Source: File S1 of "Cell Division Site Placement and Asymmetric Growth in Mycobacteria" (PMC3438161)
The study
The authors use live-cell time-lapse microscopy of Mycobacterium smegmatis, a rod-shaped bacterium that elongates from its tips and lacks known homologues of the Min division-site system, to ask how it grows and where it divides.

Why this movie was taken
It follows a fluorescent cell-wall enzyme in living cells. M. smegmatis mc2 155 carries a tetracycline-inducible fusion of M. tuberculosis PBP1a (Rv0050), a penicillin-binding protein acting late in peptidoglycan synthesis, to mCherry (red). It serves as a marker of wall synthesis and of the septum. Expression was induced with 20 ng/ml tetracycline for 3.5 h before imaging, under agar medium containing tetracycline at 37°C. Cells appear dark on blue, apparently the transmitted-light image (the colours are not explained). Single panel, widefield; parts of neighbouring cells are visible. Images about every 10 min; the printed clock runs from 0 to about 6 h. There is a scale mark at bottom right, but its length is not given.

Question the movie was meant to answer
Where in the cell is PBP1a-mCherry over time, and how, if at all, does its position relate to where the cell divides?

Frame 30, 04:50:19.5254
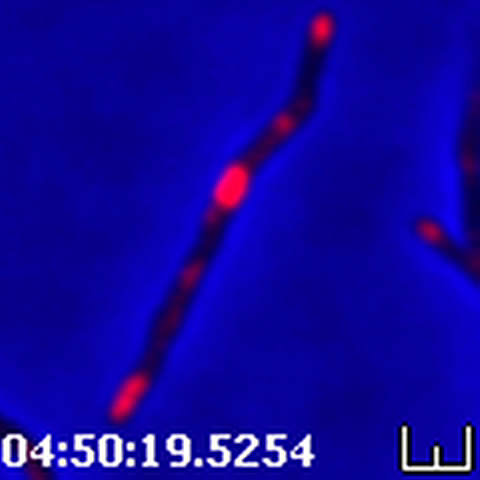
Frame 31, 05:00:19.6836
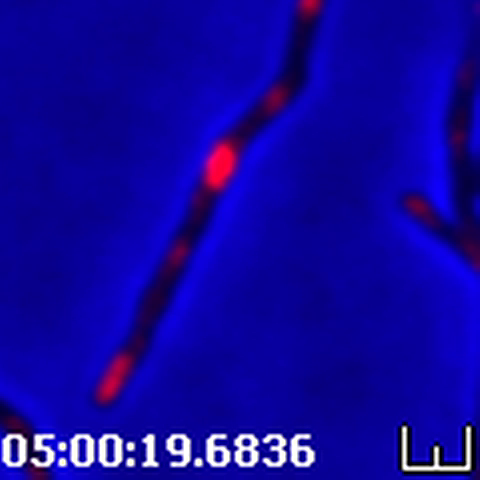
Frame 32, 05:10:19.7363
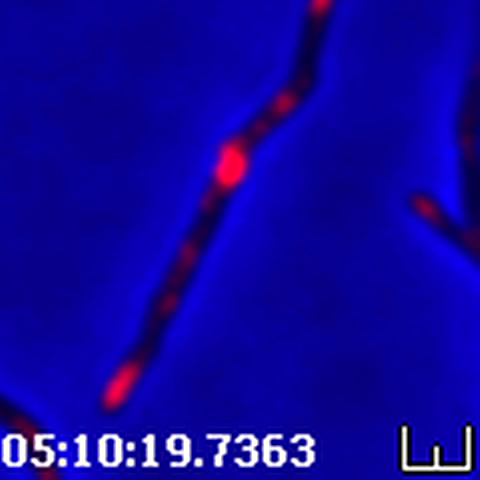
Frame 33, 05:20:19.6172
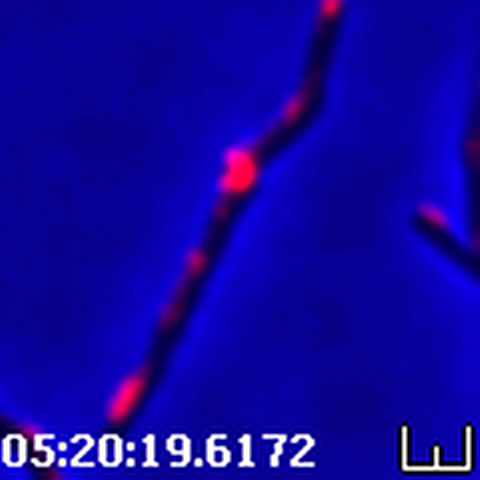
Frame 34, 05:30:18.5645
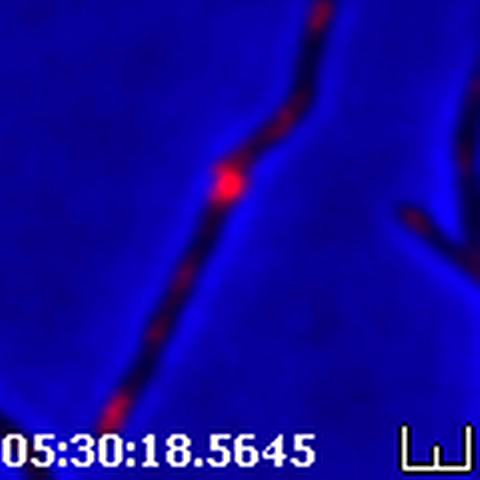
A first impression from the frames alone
Possible next-generation division sites load PBP1a before the daughters are fully apart. Seen: one discrete spot lies in the interior of each half, visible by 04:40–04:50 before any step in the outline, and both become compact and much brighter at 05:50–06:00. Both hold nearly constant distance from the parting site. They lie roughly 40% of the way from the new ends toward the old poles. Inference: they may be the daughters' own division sites, marked around or even before birth. Focus improvement contributes to the brightening, but the inner spot also gains relative to the polar cap. Enzyme simply held on older wall would look the same.

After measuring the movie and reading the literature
Extra wall-enzyme spots before two cells part
In 2 of 4 filmed mycobacteria (3 of 8 cell halves), a wall-building enzyme gathers at a fixed interior spot about a third to two-fifths of the way along a future daughter before the cells come apart, but no film runs long enough to show whether the daughter later divides there.

First, what cannot be tested: no film follows a daughter to its own division, and nothing marks FtsZ or membrane. Whether the spots are the daughters' division sites is therefore open.

A mycobacterium elongates from its ends and places a septum near the middle long before its halves part. Here the tagged wall enzyme marks the septum by about 01:40, and the outline steps near 05:10-05:20. Does enzyme also gather inside the future daughters meanwhile?

In this cell it does, in both halves. In frames 29-36 a lower spot sits 99 ± 3 px (2.9 µm) and an upper one 86 ± 4 px (2.5 µm) from the septal patch; a separate peak search agrees. Three corrections apply. The upper locus is weakly present from 02:10, so 04:40 is a brightening. The lower half has a second, weaker spot. The final gain over the polar cap is clear for the lower spot (0.47 to 0.84) but modest for the upper, already at 0.55-0.59.

Counted over all four movies with one method, 3 of 8 halves, in 2 of 4 cells, hold a bright steady spot. The third is in File S3: a patch near the septum at frames 16-18, then a spot that stays at 0.37-0.40 of its half from frame 19 to the end, 0.6-1.3 times the septal brightness, with no visible constriction. Patch, then stable spot, is how the paper describes a true septum. S3's other half and both halves of S2 lack one. S4 has steady but low-contrast peaks, which shows that steadiness alone is not specific.

Several measurements speak against the division-site reading. In S2 a secondary spot, 0.7-2.0 times as bright as the later septal spot, held its place for five frames and was then gone. Two of the three spots fall mainly outside the central fifth where the paper finds 87% of septal spots. The S1 lower and S3 spots drift outward (about 0.8 and 2 px per frame). Two of three lie just inside a bend, where enzyme may simply be held on old wall. Excess synthase is known to perturb growth sites (PMC4483258).

The paper discusses only the single septal spot (Figs 1-3). The nearest opened paper, a review, reports inherited surface troughs used as later division sites (PMC5871693); replication also restarts before cytokinesis (PMC5338351). Preparing a site ahead is thus known. What remains new is a late wall synthase at steady interior positions in some prospective daughters before they part. I put daughter-site identity at 0.35.

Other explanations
1. Transient, non-committed patches (about 0.3). For: S2 frames 16-20 hold a second spot 44-54 px from the later septal spot, 0.7-2.0 times as bright, gone at frame 21; the paper describes moving patches. Against: the S1 and S3 spots lasted at least 8 and 11 frames and were still bright at the end.

2. Enzyme held on old wall, at a bend or behind the former pole (about 0.2). For: S1 upper lies about 20-25 px inside the bend and near the early cap (94-103 px, frames 4-9); S3's is just inside a bend. Against: S1 lower half is straight; the lower spot gains on the cap; the S3 spot appears late.

3. Over-expression of the fusion creating extra foci (about 0.1). For: signal rises through the movie; excess PonA1 makes ectopic poles (PMC4483258); fusion expression disrupts VanBODIPY staining (Fig 2C). Against: that study saw no misplaced septa and no bulge is seen here. The needed control, low-level native tagging followed over time, is not among these movies.

4. Focus, display or saturation artefact (about 0.05). Focus changes brightness (frames 27, 28, 34), not position; spots are unsaturated.

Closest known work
Nearest opened: PMC5871693 (review, passages), reporting Eskandarian 2017: surface wave troughs are inherited, cells divide at the centermost one, the others serve later divisions. Same: division sites prepared ahead. Differs: a surface landmark, not a synthase. Eskandarian 2017 itself was not found and not opened, so synthase imaging in it cannot be excluded. 
PMC6978421 (passages opened): landmarks appear up to two generations ahead; no PBP at them in what I read. 
PMC5338351 (passages opened): replication restarts before cytokinesis; DNA, not wall enzyme. 
PMC4483258 (passages opened): PonA1 at pole and mid-cell; excess gives ectopic poles; cells with two ectopic poles usually have multiple septa. 
PMC7968930 (passages opened): SepH and FtsZ; nothing on this timing. 
PMC3438161 (opened, source): same movies; describes only the one septal spot. 
Left as new: PBP1a foci at steady interior positions in 3 of 8 prospective daughters before visible separation; their meaning is open.

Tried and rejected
Onset at 04:40: rejected (upper locus traceable from 02:10). One spot per half: rejected for the lower half. Pure focus artefact: rejected (positions and cap ratios). A rule for both daughters: rejected (S3 one-sided; S2 none). 
Limits of the count: the search window is 0.22-0.75 of each half; the null treats frames as independent; S4's weak peaks pass the position test (p 0.0004 and 0.0008) and S3's weak half passes at 0.02, so steadiness alone is not specific and the count rests on contrast. S2 tracing stops at frame 27 where the cell merges with a neighbour. First S3 tracing failed after frame 24 and was redone. S1 frames 1-4 not used because the central patch is ambiguous. 
Could not be run: daughter's later division, FtsZ or membrane co-label, native-level expression over time.

